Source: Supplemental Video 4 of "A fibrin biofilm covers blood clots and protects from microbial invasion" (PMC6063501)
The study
The authors examine how fibrin is arranged at the outer, air-exposed face of blood clots, using human blood, plasma and purified fibrinogen in vitro and mouse skin wounds in vivo.

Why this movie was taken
It belongs to a set following the clot surface over time by laser scanning confocal microscopy. A drop of diluted human plasma containing Alexa Fluor 488-labelled fibrinogen (green: fibrinogen/fibrin) was clotted in a slide well. Tissue plasminogen activator (tPA, 85 ng/ml), which converts plasminogen to plasmin, was then added and imaging began immediately. Single panel: a 3D rendering of the clot edge at the air-liquid interface. The authors call the continuous sheet at this surface the film; the fibres behind it are the clot network. Axes mark about 210 x 210 x 20 µm. Z-stacks (29 x 0.7 µm) were taken every 60 s; the printed clock runs from 0 to 1,800 s. The movie has more frames than stacks, so neighbouring frames may show the same time point.

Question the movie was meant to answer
After tPA is added, do the film and the fibre network change, and if so, how do they compare in timing?

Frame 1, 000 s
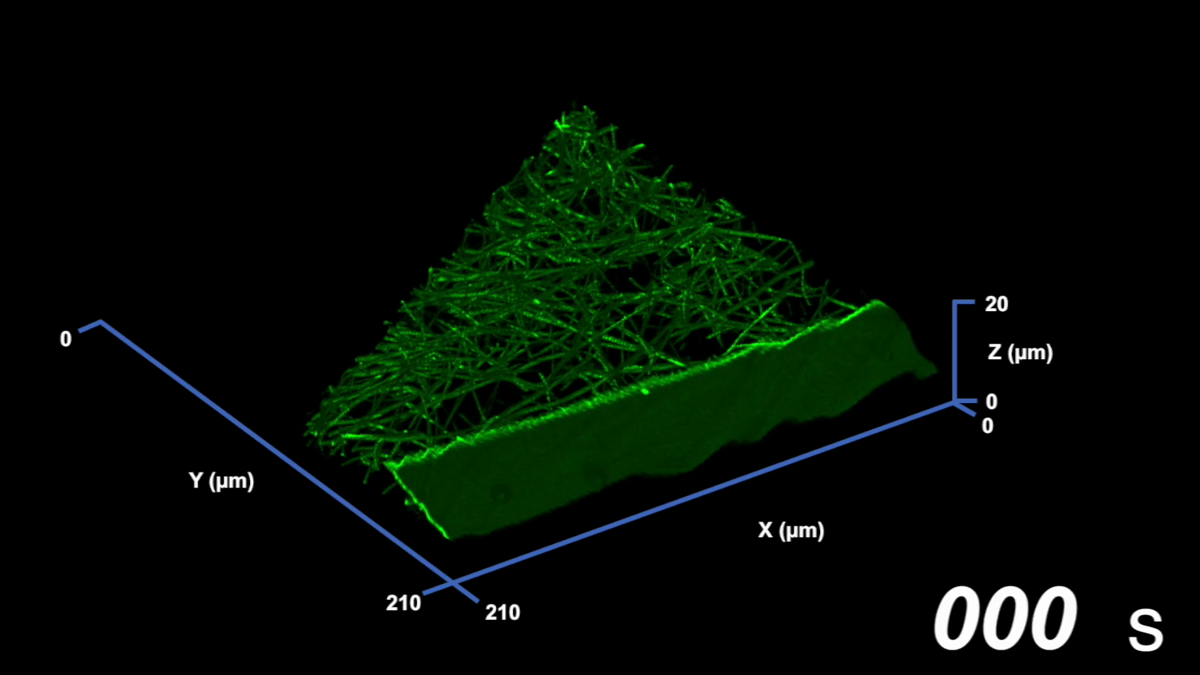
Fibrin at the edge of this plasma clot is organised in two ways. In the interior, thrombin-cleaved fibrinogen has polymerised into a branching network of straight, crossing fibres with open, fluid-filled pores. At the air-liquid interface, the labelled protein instead forms a continuous sheet, the film, with no pores resolved across its face and only a few faint ring-like marks. Fibres run up to the back of the film, and some appear to end on it, so the two are probably physically joined, though this view cannot prove it.

Clots are normally cleared by fibrinolysis. From other work, tPA and plasminogen both bind fibrin, which greatly speeds plasmin formation; plasmin then cuts fibres across, exposing new binding sites that amplify lysis, while plasma inhibitors such as α2-antiplasmin restrain it. The tPA just added will test whether film and fibres are equally open to this attack. If both are fibrin, both should be digestible, but packing, cross-linking and enzyme access could set different rates.

At 0 s the clot looks intact: fibres are dense and well defined, and the film is unbroken along the edge, its irregular lower border probably reflecting the limit of the imaged volume or the clot's shape. No lysis is evident, making this the baseline.

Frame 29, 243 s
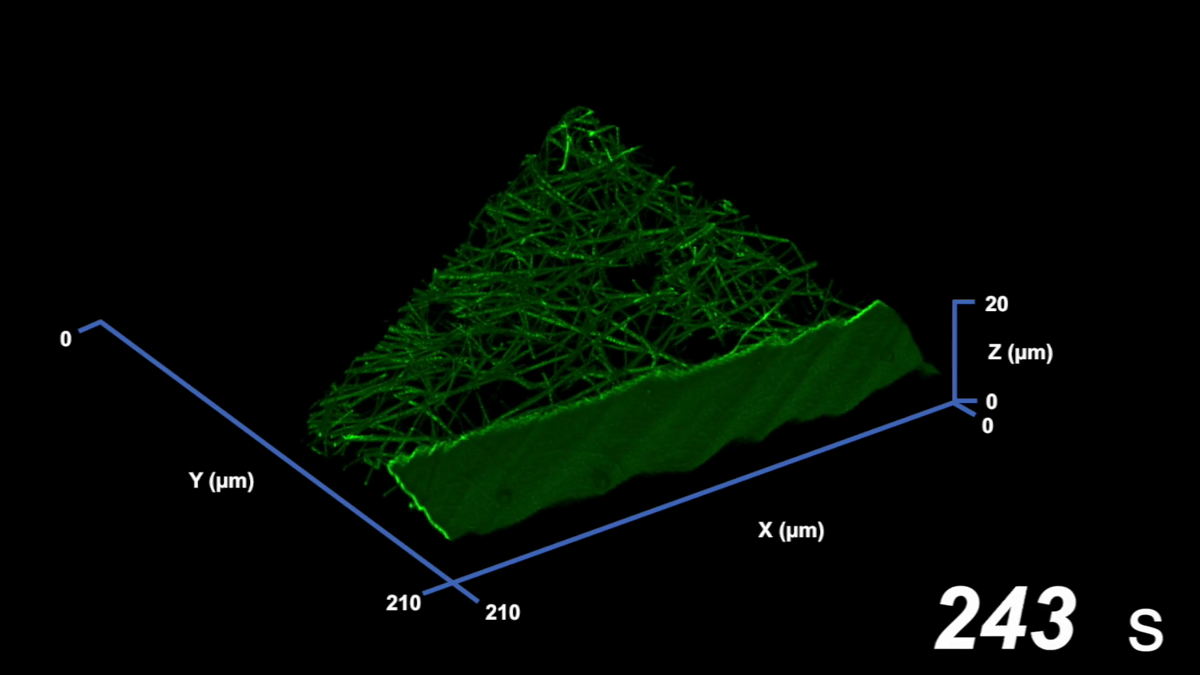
The clot is still in the lag phase of fibrinolysis as far as its architecture shows: four minutes after tPA, both kinds of fibrin are structurally intact. The network fibres still span the interior, and the same large pores persist without clearly widening. The film remains one unbroken sheet, and the faint rings on it are still present.

Plasmin is probably already forming. tPA must first diffuse in, meet plasminogen on fibrin and outpace α2-antiplasmin, and a fibre needs many cuts across its bundled protofibrils before it parts, so early digestion could be invisible here.

The network nevertheless dims steadily from the first stack, losing about a sixth of its signal by 243 s, while the film's face brightens by about a tenth and gains faint slanting bands. Opposite trends in the same stacks argue against uniform bleaching as the whole explanation, so early loss of fibrin from the fibres is possible; stronger bleaching of thin fibres or a small focus shift could still contribute. The bands might be slight folding of the film or a rendering effect. Nothing has parted yet, so the film and network cannot be ranked by timing.

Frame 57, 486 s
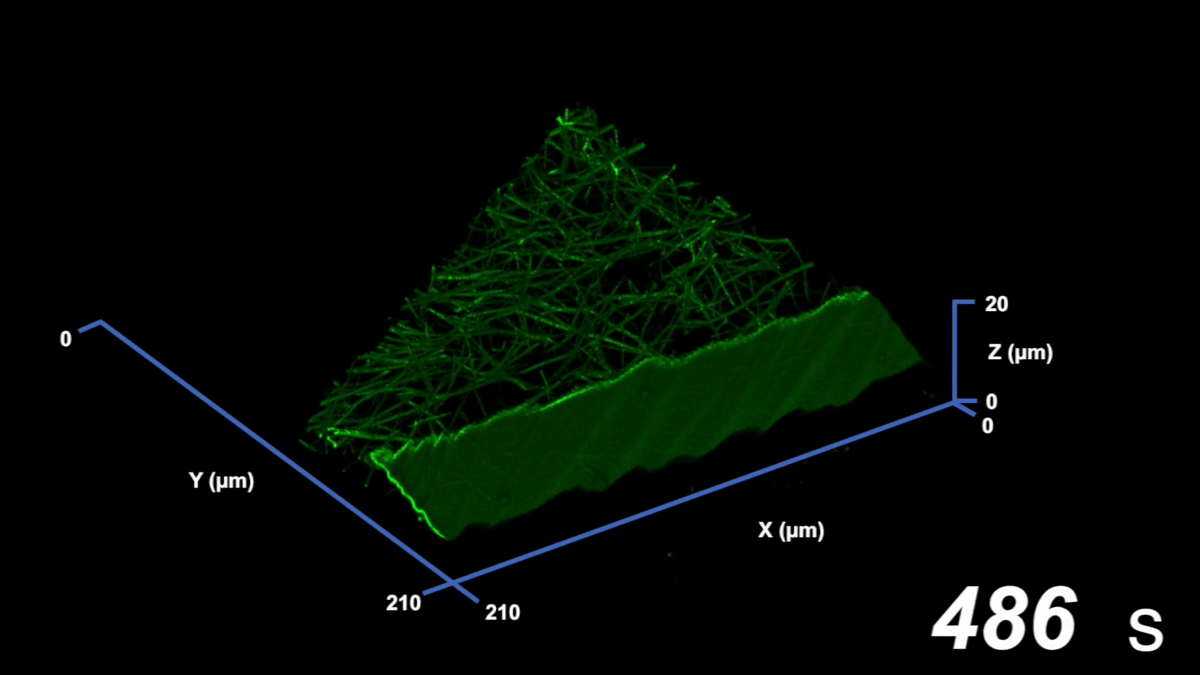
Lysis is becoming visible in the fibre network, while the film stays continuous. Between four and eight minutes the fibres become sparser and dimmer, and gaps widen in places. The clearest damage is where fibres meet the film: near one end, a straight fibre that ran onto the film at 311 s has faded to a stub by about 380 s and is gone by 450 s, and a thicker one beside it loses its connection over the same period. Plasmin has probably severed them; bleaching could explain general dimming, but not the selective loss of these links.

The film shows no hole or tear, but from about 350 s its upper rim creeps toward the network, by roughly 10 µm at the end where those fibres parted and hardly at all near the other. Altered support from the loosening network is the likely cause, and the uneven shift argues against simple drift of the sample. At the opposite end the upper corner brightens and curls, and clumped fibre ends gather beside it. The film's face stops brightening and begins to dim slightly, and a few specks outside it at 486 s may be released fibrin fragments. So far the network is failing first, though the film may already be partly digested without having broken.

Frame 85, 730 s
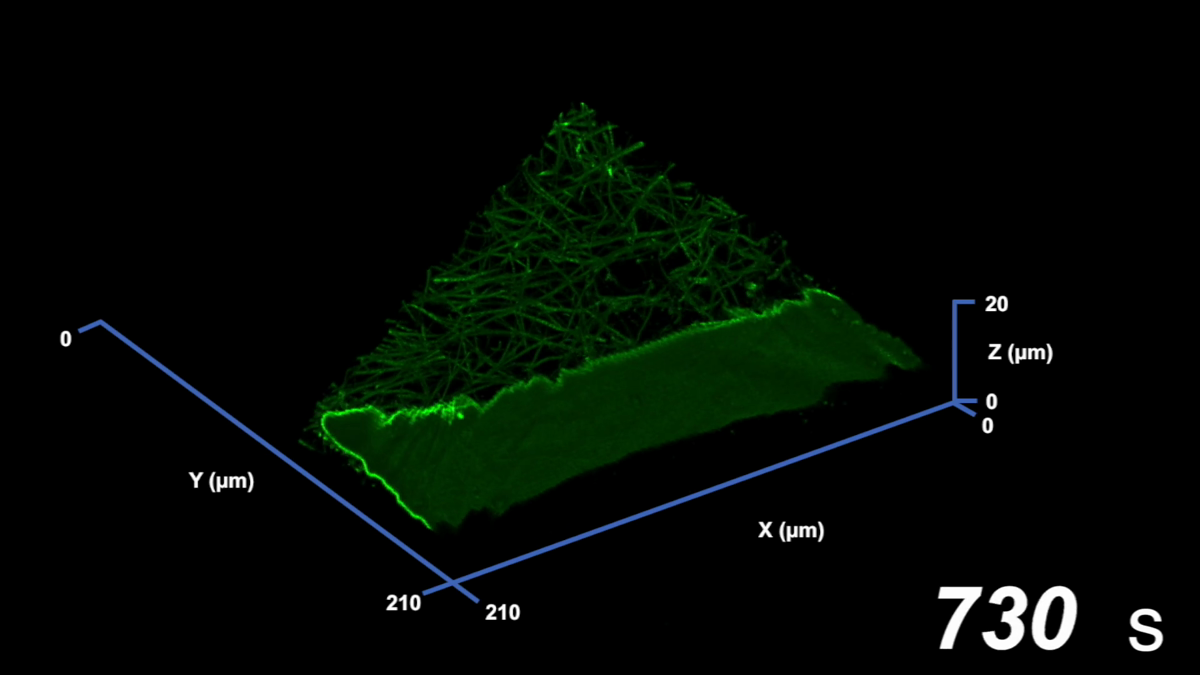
The clot is losing mechanical integrity: its film is now buckling toward the interior while the fibres keep thinning. The rim goes on creeping inward through 550 s. Specks then gather beside one end of the film, which is already ragged and speckled by about 590 s. At the opposite end the upper rim crumples into pleats and bright clumps, a bright patch appears behind its corner at about 660 s, and by 695 s that corner lies bent back over the network, some 20-30 µm from where it was. The middle moves less and the far network stays put, so drift alone cannot explain this.

Plasmin has probably cut fibres that fixed the film in place. Simply releasing an inward pull would let the sheet move outward, so its inward buckling suggests that the lost fibres had braced it, that surviving fibres still pull on it, or that fluid pushes it. The film's face still shows no hole, but it dims by a further tenth or so, which could be early thinning, bleaching or a change of tilt. Its fraying end may mark the start of its own digestion, or just a bend across the volume's edge. The network is dimmer and more fragmented but still spans the interior, so its earlier start has not yet meant collapse, and the timing gap may be small.

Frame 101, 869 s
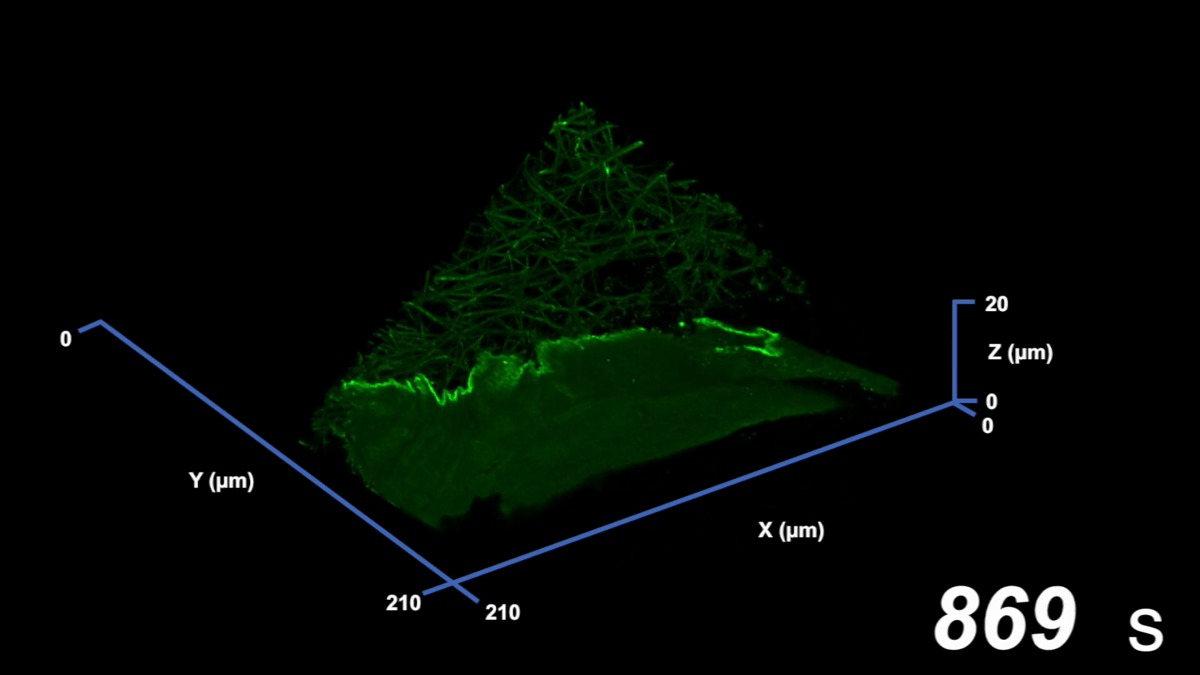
The film is coming loose and folding as its fibre support fails, yet it still holds together as a sheet while the network disintegrates behind it. At about 765 s a cleft separates a tapering upper strip from the lower film at the end that frayed earlier, and it deepens through 869 s. This could be a tear or a fold leaving the imaged volume. By about 834 s the rim above it doubles into bright creases, probably overlapping layers of film rather than new fibrin. The opposite rim crumples further, and the middle bulges toward the interior.

Fibres behind the creased end break into short pieces and specks between about 800 and 869 s, opening a dark gap between film and network, whereas the deeper network still spans the interior. Plasmin has probably cut many fibre attachments there, so slack film moves with residual tension or fluid flow. Its face shows no clear hole, which fits slower film breakdown, but folding can hide thinning.

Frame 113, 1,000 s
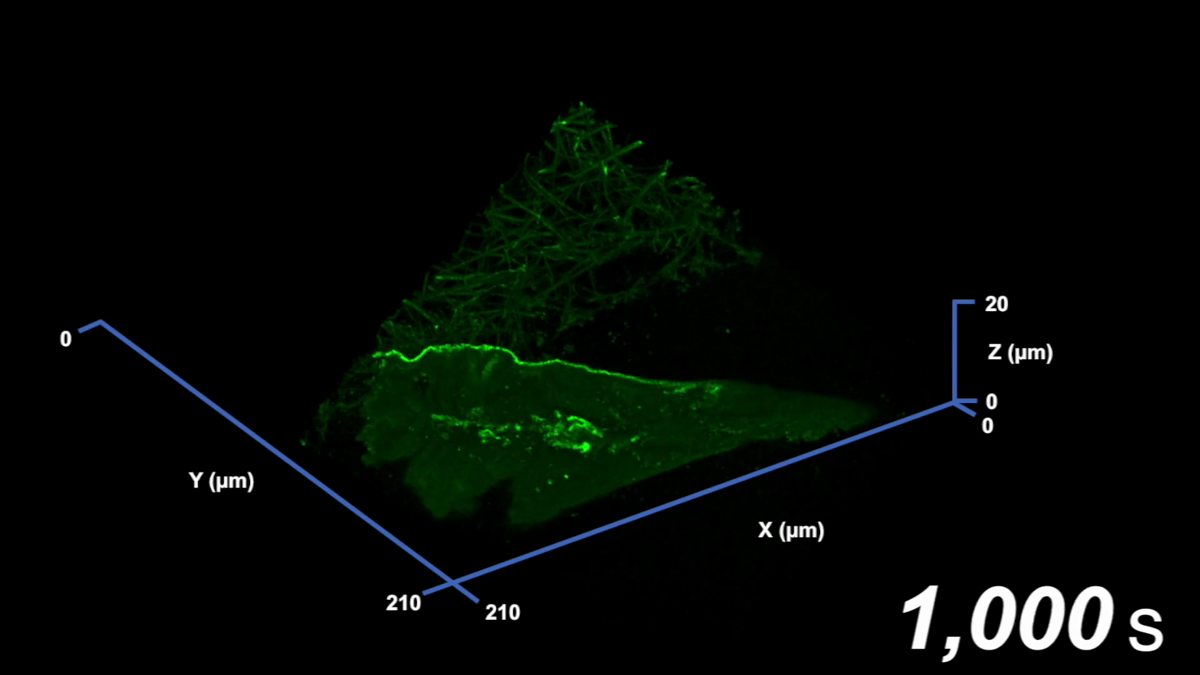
The film has largely parted from the network along one half of the clot edge, which supports fibre support failing before the sheet does. The gap behind the previously creased end widens into a broad, nearly fibre-free zone containing a few specks, as the network's near margin breaks back and the film's rim shifts outward. Plasmin has probably cut most fibres there, though clumped ends may also have been pulled away with the film. Deeper fibres persist.

The freed film keeps refolding: its opposite rim crumples sharply at 900 s, then smooths by 1,000 s. By 950 s bright creases and clumps lie across its face, and by 1,000 s they are broken up and closer to the middle. These are probably overlapping film or collapsed fibre remnants. The earlier cleft closes by 950 s, favouring a fold over a tear. The lower border becomes more notched, possibly early film digestion, but movement through the volume's limit could do the same.

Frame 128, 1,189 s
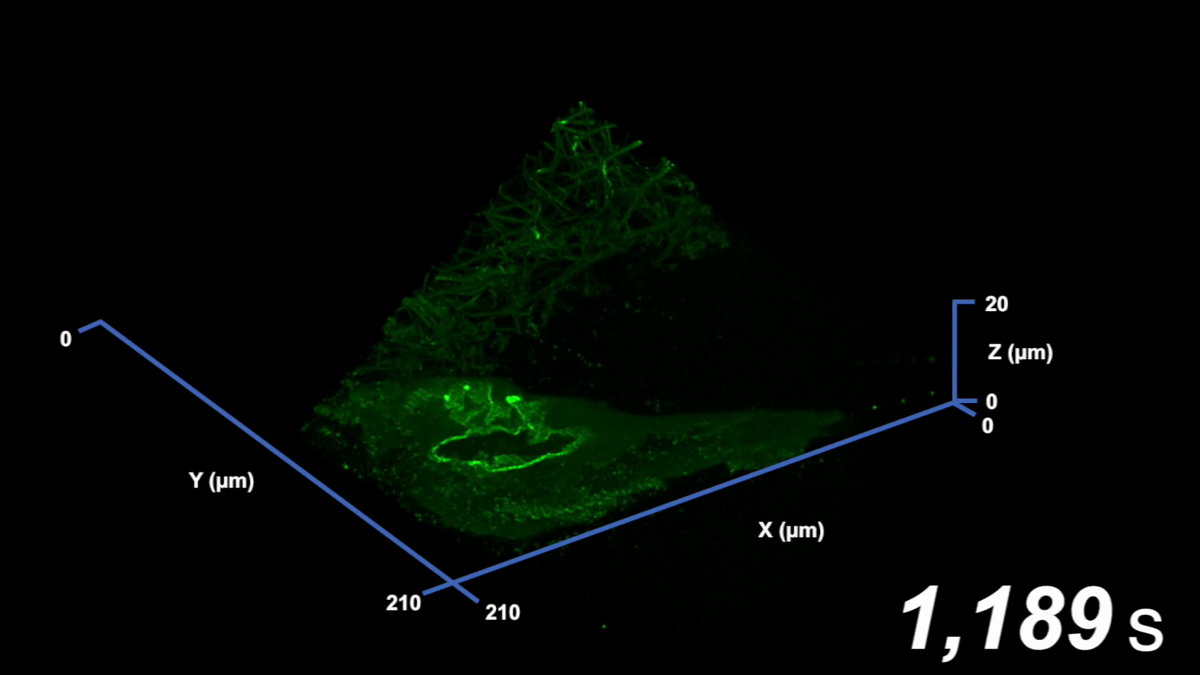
The film is now collapsing and starting to break up, while part of the fibre network still stands. By about 1,050 s its creases have given way to a broad bright outline around a dim area. By 1,101 s that outline is jagged, with crumpled flaps hanging inside a darker centre, and by 1,151 s it has shrunk to a smaller bright-rimmed oval. Plasmin may have opened a hole whose edges rolled up, but a digesting hole should widen. A slack fold or bulge crossing the imaging limit could also leave a shrinking ring, so a hole is not proven there.

Better evidence of film digestion lies in the tapering half, away from the oval. Specks gather on the film's face there by 1,101 s, and by 1,151 s small dark, speckle-edged gaps have opened among them while the lower border becomes eroded. These look like fibrin being lost from within the sheet, though some specks could be fibre debris. The notch in the film's lower border disappears by about 1,050 s, so that was probably movement rather than digestion. Deeper fibres persist, sparser and more tangled, so lysis of film and network overlaps.

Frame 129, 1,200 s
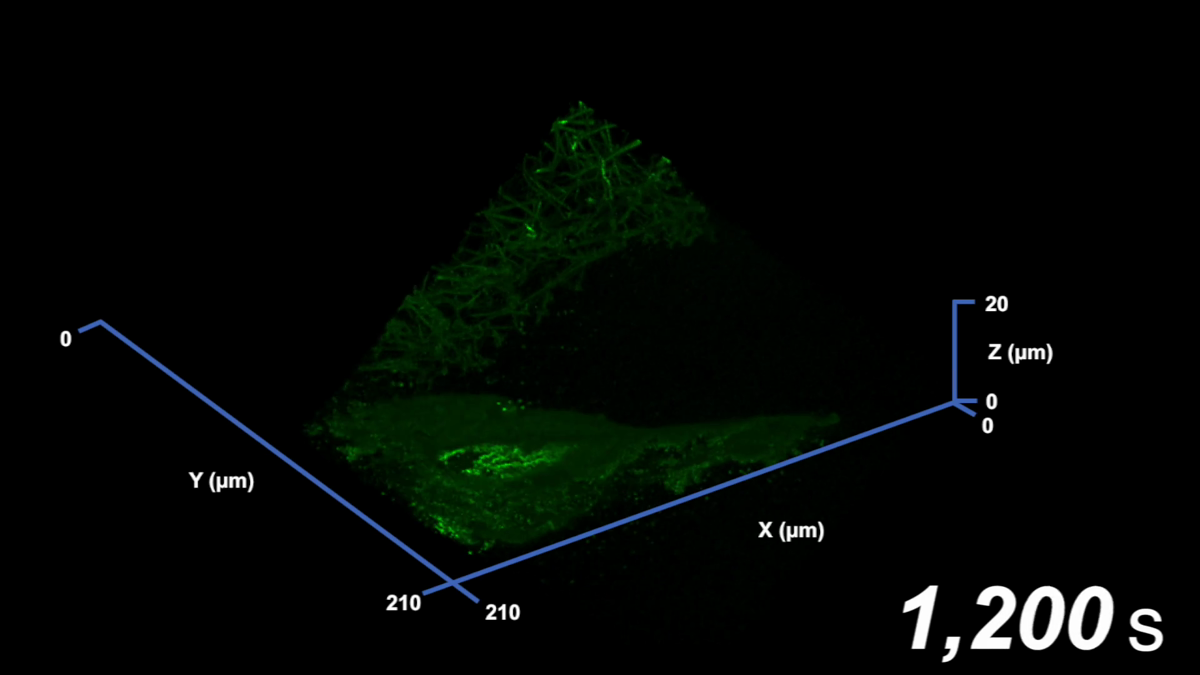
The loosened film is still shifting and refolding, and the remaining network is losing its last visible links to it. These are two successive stacks, and the earlier had been on show since 1,151 s, so the abrupt change represents about 50 s on the clock rather than 11 s. The bright-rimmed oval shrinks and largely fills with crinkled fibrin, and the crumpled flaps above it vanish, leaving a few specks at the film's rim. A hole being enlarged by plasmin should not close, so a slack bulge or fold crossing the imaging limit now seems more likely. The flaps may have flattened, moved out of the volume or been digested; movement during scanning could add to the jagged look.

The gaps in the film's tapering half behave differently: they grow and deepen, with specks along their margins, as expected if plasmin is perforating the sheet. The rest of the film's face remains continuous but dim, and specks concentrate at its near corner. The network's near margin is sparser and has pulled back, so the gap now runs along nearly the whole film. Deeper fibres persist, so neither structure has been fully lysed.

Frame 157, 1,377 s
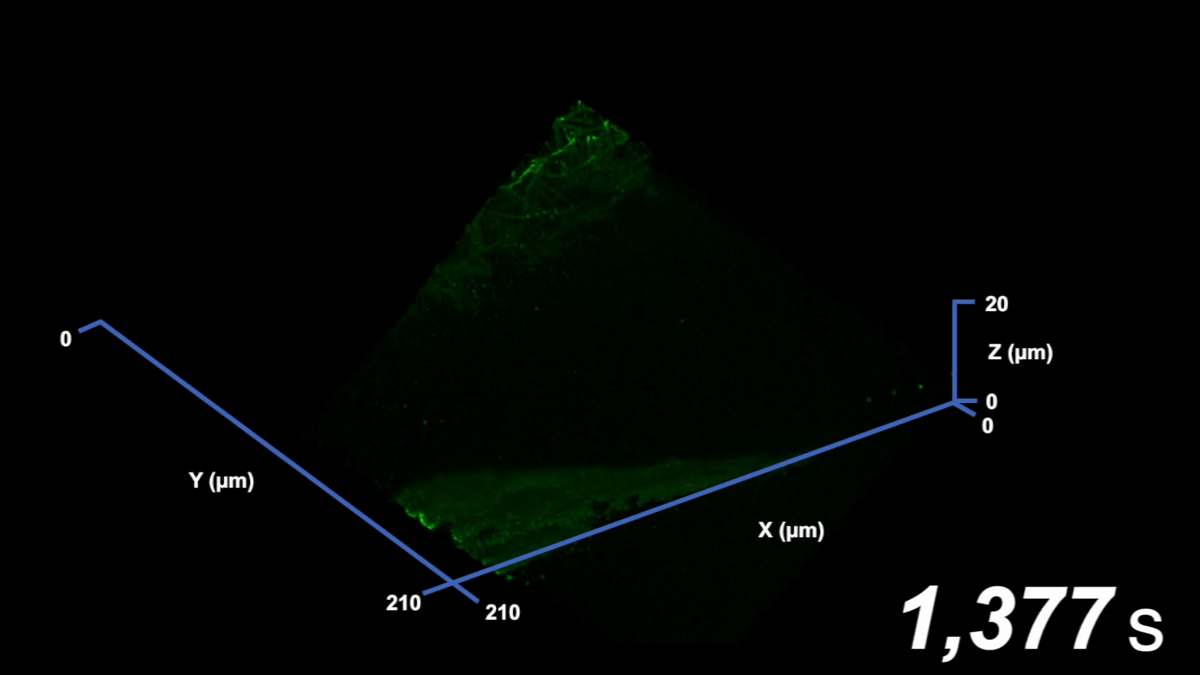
Plasmin is now clearing the remaining network from its exposed face inward, while the film is perforated and shrinks to a remnant. The fibre front retreats steadily, and by 1,377 s only a blurred strip is left along the side farthest from the film, densest at the far corner, with a few bright, bent strands that are probably severed fibres bundled as they lost tension. A moving front is also what other work reports when tPA is introduced at a clot's edge (PMC5547096). Specks cross the emptied zone, probably drifting fibrin fragments; evenly spaced rows may be single fragments caught in successive optical slices. A faint haze is now visible in this zone and on the film's air side, probably soluble labelled fragments.

The film's crumpled oval smooths away by 1,250 s, supporting a fold, although a dark slit stays nearby and opens onto the near edge by about 1,326 s. In the tapering half, the enclosed gap widens to about twice its area by 1,225 s and then breaks through the lower border by 1,275 s, leaving only a narrow upper strip. Growth and breakthrough make this a real perforation, so plasmin is probably digesting the film from within as well as from its ragged, beaded edges. The film also shifts outward by tens of micrometres, so some of its lost area has probably left the imaged volume. Network loss still leads, but lysis of the two clearly overlaps.

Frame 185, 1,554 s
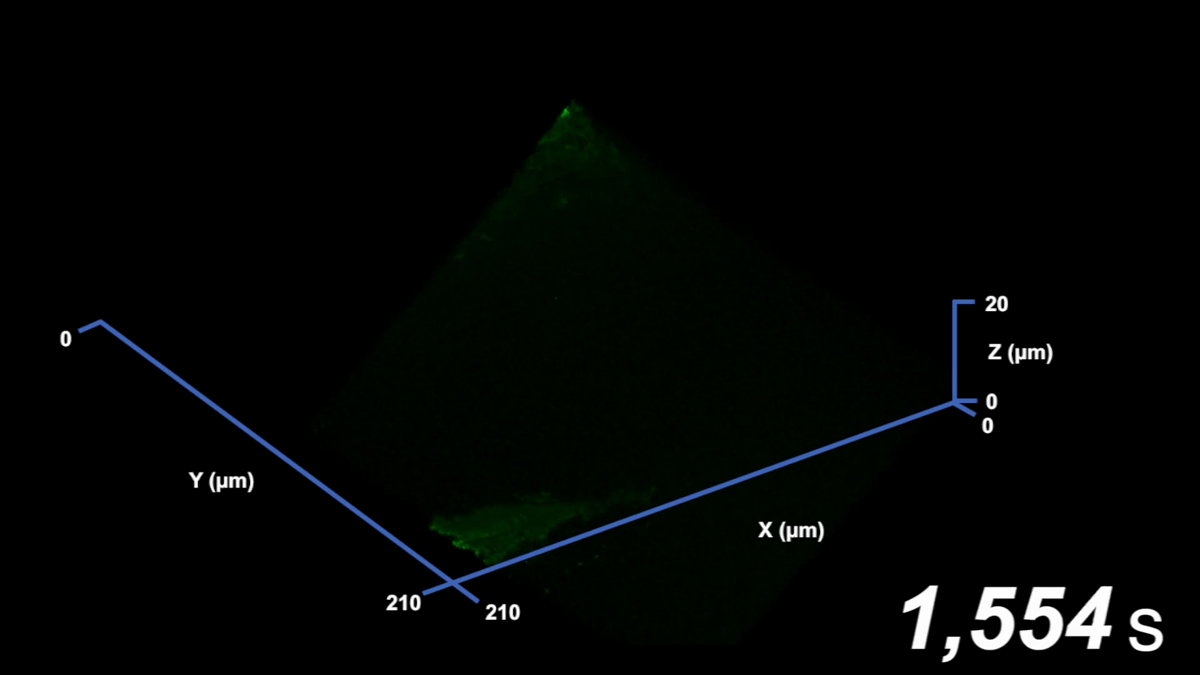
Fibrinolysis is nearly complete in the imaged part of the network, and plasmin is now probably consuming the film too. The last fibres draw together into bright bent strands at the far corner through about 1,450 s, when a beaded row appears beside them; this is probably a moving fragment caught in successive slices. The strands are probably severed, slack fibres bundling. They then fade quickly, leaving a small, faint tangle at the far corner by 1,554 s. The film stays visible throughout, so bleaching alone cannot explain their loss. Specks in the cleared zone become fewer, though some still pass.

The film's near end smooths into a bright rim by 1,433 s, then turns jagged. Its tapering end frays from about 1,477 s, and the sheet shortens to a small ragged remnant. Its borders recede from several sides, which favours digestion from the edges over simple drift, although folding or exit from the volume may contribute. The film therefore remains the larger structure, but both now survive only as remnants.

